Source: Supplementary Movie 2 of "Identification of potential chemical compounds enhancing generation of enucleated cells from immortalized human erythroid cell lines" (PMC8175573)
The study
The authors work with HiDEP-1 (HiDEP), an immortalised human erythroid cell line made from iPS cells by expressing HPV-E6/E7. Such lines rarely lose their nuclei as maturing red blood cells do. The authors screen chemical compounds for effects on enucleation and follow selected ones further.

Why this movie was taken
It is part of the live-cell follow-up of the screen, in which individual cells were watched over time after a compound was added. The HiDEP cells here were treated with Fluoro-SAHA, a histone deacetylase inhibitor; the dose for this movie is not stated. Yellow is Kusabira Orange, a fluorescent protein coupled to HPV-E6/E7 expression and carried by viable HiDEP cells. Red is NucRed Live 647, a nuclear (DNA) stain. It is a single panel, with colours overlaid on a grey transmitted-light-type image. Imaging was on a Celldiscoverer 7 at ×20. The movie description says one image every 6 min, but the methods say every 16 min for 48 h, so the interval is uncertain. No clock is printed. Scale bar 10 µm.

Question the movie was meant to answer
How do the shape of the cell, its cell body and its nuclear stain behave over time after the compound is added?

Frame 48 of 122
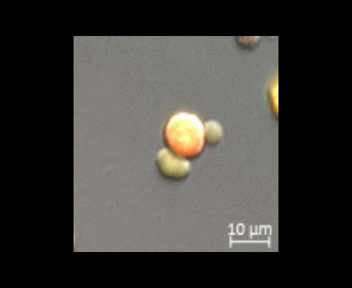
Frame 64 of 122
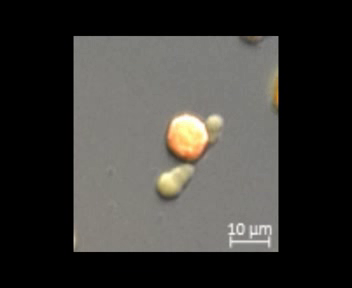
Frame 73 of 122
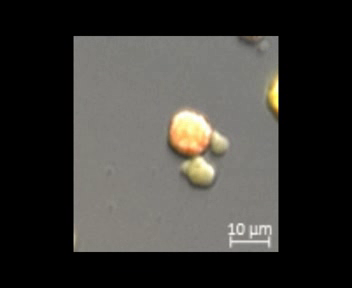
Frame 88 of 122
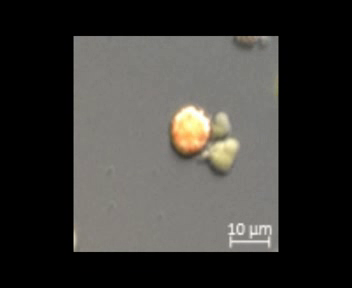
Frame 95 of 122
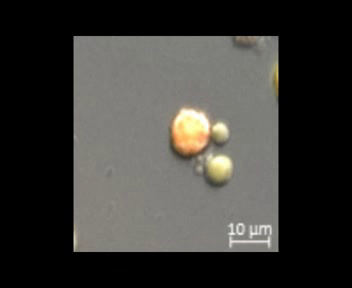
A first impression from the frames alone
A cytoplasmic piece without visible DNA keeps pinching, budding and re-fusing to the last new exposure. Seen: the larger lobe passes through bean (48), cleft pair (56), sphere (59), pear (64), heart (70), notched block (80), cluster (83), smooth sphere (95), egg (98), furrowed rod with a free-end bead (103), three-way cluster (108), figure-of-eight (113) and smooth oval (118). It repeatedly returns to a smooth, KO-positive mass of about 7 µm. Inference: the piece is sealed, still has ATP and has its own contractile cortex, because a dead bleb or passive tube should relax once or fragment rather than cycle. The deep furrow at the free end in 103 is hard to explain by pressure from the body. Known: young reticulocytes are irregular and motile, so this may be early reticulocyte remodelling without a nucleus. A count of shape cycles could be a viability readout that separates enucleation from apoptotic fragmentation.

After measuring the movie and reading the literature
Nucleus-free cell pieces keep changing shape
In both of the paper's two movies, a piece split from a drug-treated red-cell precursor and lacking visible DNA goes back and forth between lobed and rounded shapes until the recording ends, but what drives this was not tested.

No test of cause was possible: there is no inhibitor, ATP, caspase or membrane-integrity measurement on these pieces, and only two cells were filmed.

What is seen is clear. A drug-treated HiDEP cell puts out a large yellow lobe without visible nuclear stain, which alternates between lobed and rounded shapes to the last new exposure at frame 118. It is compact at 62, 97 and 122 and elongated or lobed between them, with aspect ratios up to 1.91. Consecutive outlines overlap 0.68-0.91 after best alignment, against 0.96 for the intact cell. The other movie, labelled standard enucleation, repeats this: its single DNA-free piece is round, two-lobed, round, multi-lobed, nearly round, lobed and round, partly while visibly clear of the nuclear body. So the count is 2 of 2 lobes, and the behaviour is not special to rupture.

The main trap is a rigid cluster rolling over. I rotated bead models of the lobed shapes in 3D. Models from frames 107-117 never exceed 22.4 px, yet the next state, 122, is 26.8 px, and it is wider at all five thresholds. In Movie 1, models from 127-137 never exceed 34.0 px, while all three round states measure 36.9-39.3 px. Rolling alone therefore fails for these transitions. It does not fail everywhere: models from frames 92 and 102 reach the width of frame 97, whose mask is also fragile, and frame 62 has too small a margin. Those two returns are seen by eye but do not prove reshaping.

The likeliest cause is a residual contractile cortex (about 65%), but a floppy spectrin-poor membrane is possible, since the drug strongly lowers SPTA1 (Fig. 7). An actively blebbing apoptotic fragment is possible too; caspase-3 is active in these cells. Counting shape changes therefore cannot be offered as a test of enucleation against apoptosis. Sealing is also inferred: steady yellow signal in Movie 1 fits it.

The paper describes small enucleated pieces and suggests microparticles; the passages retrieved do not mention continued reshaping. Fig. 3a shows an irregular piece becoming round in another cell. The nearest opened paper, PMC8959883, already states that new reticulocytes are multi-lobular and that R1 cells are motile; blebbisomes show prolonged blebbing without a nucleus. What remains new is modest: one rupture piece and one standard piece behave alike under this drug. Fast 3D imaging with a myosin inhibitor, a caspase marker and a vehicle control would decide it.

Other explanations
1. Rigid lobed piece rolling in 3D: contributes, since the lobe moves round the body; may explain 92-97-102 in Movie 2. Cannot explain 117 to 122 there, or the round states next to 127-137 in Movie 1, in the bead model. About 10% as sole cause.
2. Separate fragments restacking: the round states are single smooth discs wider than the beads. About 5%.
3. Passive, low-tension membrane deformed by flow or thermal motion: fits the paper's SPTA1 loss (Fig. 7b). Not tested; about 20%.
4. Active blebbing of an apoptotic fragment: overlaps with the best explanation. Caspase-3 is active in HiDEP, with a non-significant rise on the drug (p=0.056 for FS, Fig. 4e). Not tested, so the proposed enucleation-versus-apoptosis readout is unsupported.
5. Codec, focus or display artefact: unlikely; the same measure is flat on both intact cells.

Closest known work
Nearest opened: PMC8959883 (by keyword), which says reticulocytes just after enucleation are large and multi-lobular and that R1 cells are motile (citing Mel 1977). Same: a nucleus-free, multi-lobed, mobile erythroid piece. Differs: not drug-induced, no rupture pieces. What is left as new: repeated lobed-to-round reshaping in an HDAC-inhibitor-treated line, in one 'rupture' and one 'standard' piece.
PMC6050374 (by keyword): early reticulocytes irregular and multilobular.
PMC11906356 (by keyword): blebbisomes, 5-20 µm nucleus-free fragments with prolonged blebbing that can undergo apoptosis. Same kind of autonomous reshaping; differs in cell type and release by retraction.
Mel 1977 and Moura 2018 (myosin II in reticulocyte vesicle loss) seen only as citations.
PMC7199003, PMC4646491: no match to the words searched.

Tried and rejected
Segmentations in checks merged lobes or cut the lobe and were dropped. Movie 1 body values in a check are invalid (mask covers half the body). Inscribed width at 62 and 97 was dropped as evidence against rolling: too small a margin at 62, fragile mask and matching models at 97. Constant total signal as proof of sealing was dropped. A regular cycle is not supported: the order is irregular and undersampled. The viability readout was rejected as untested and confounded by apoptotic blebbing.

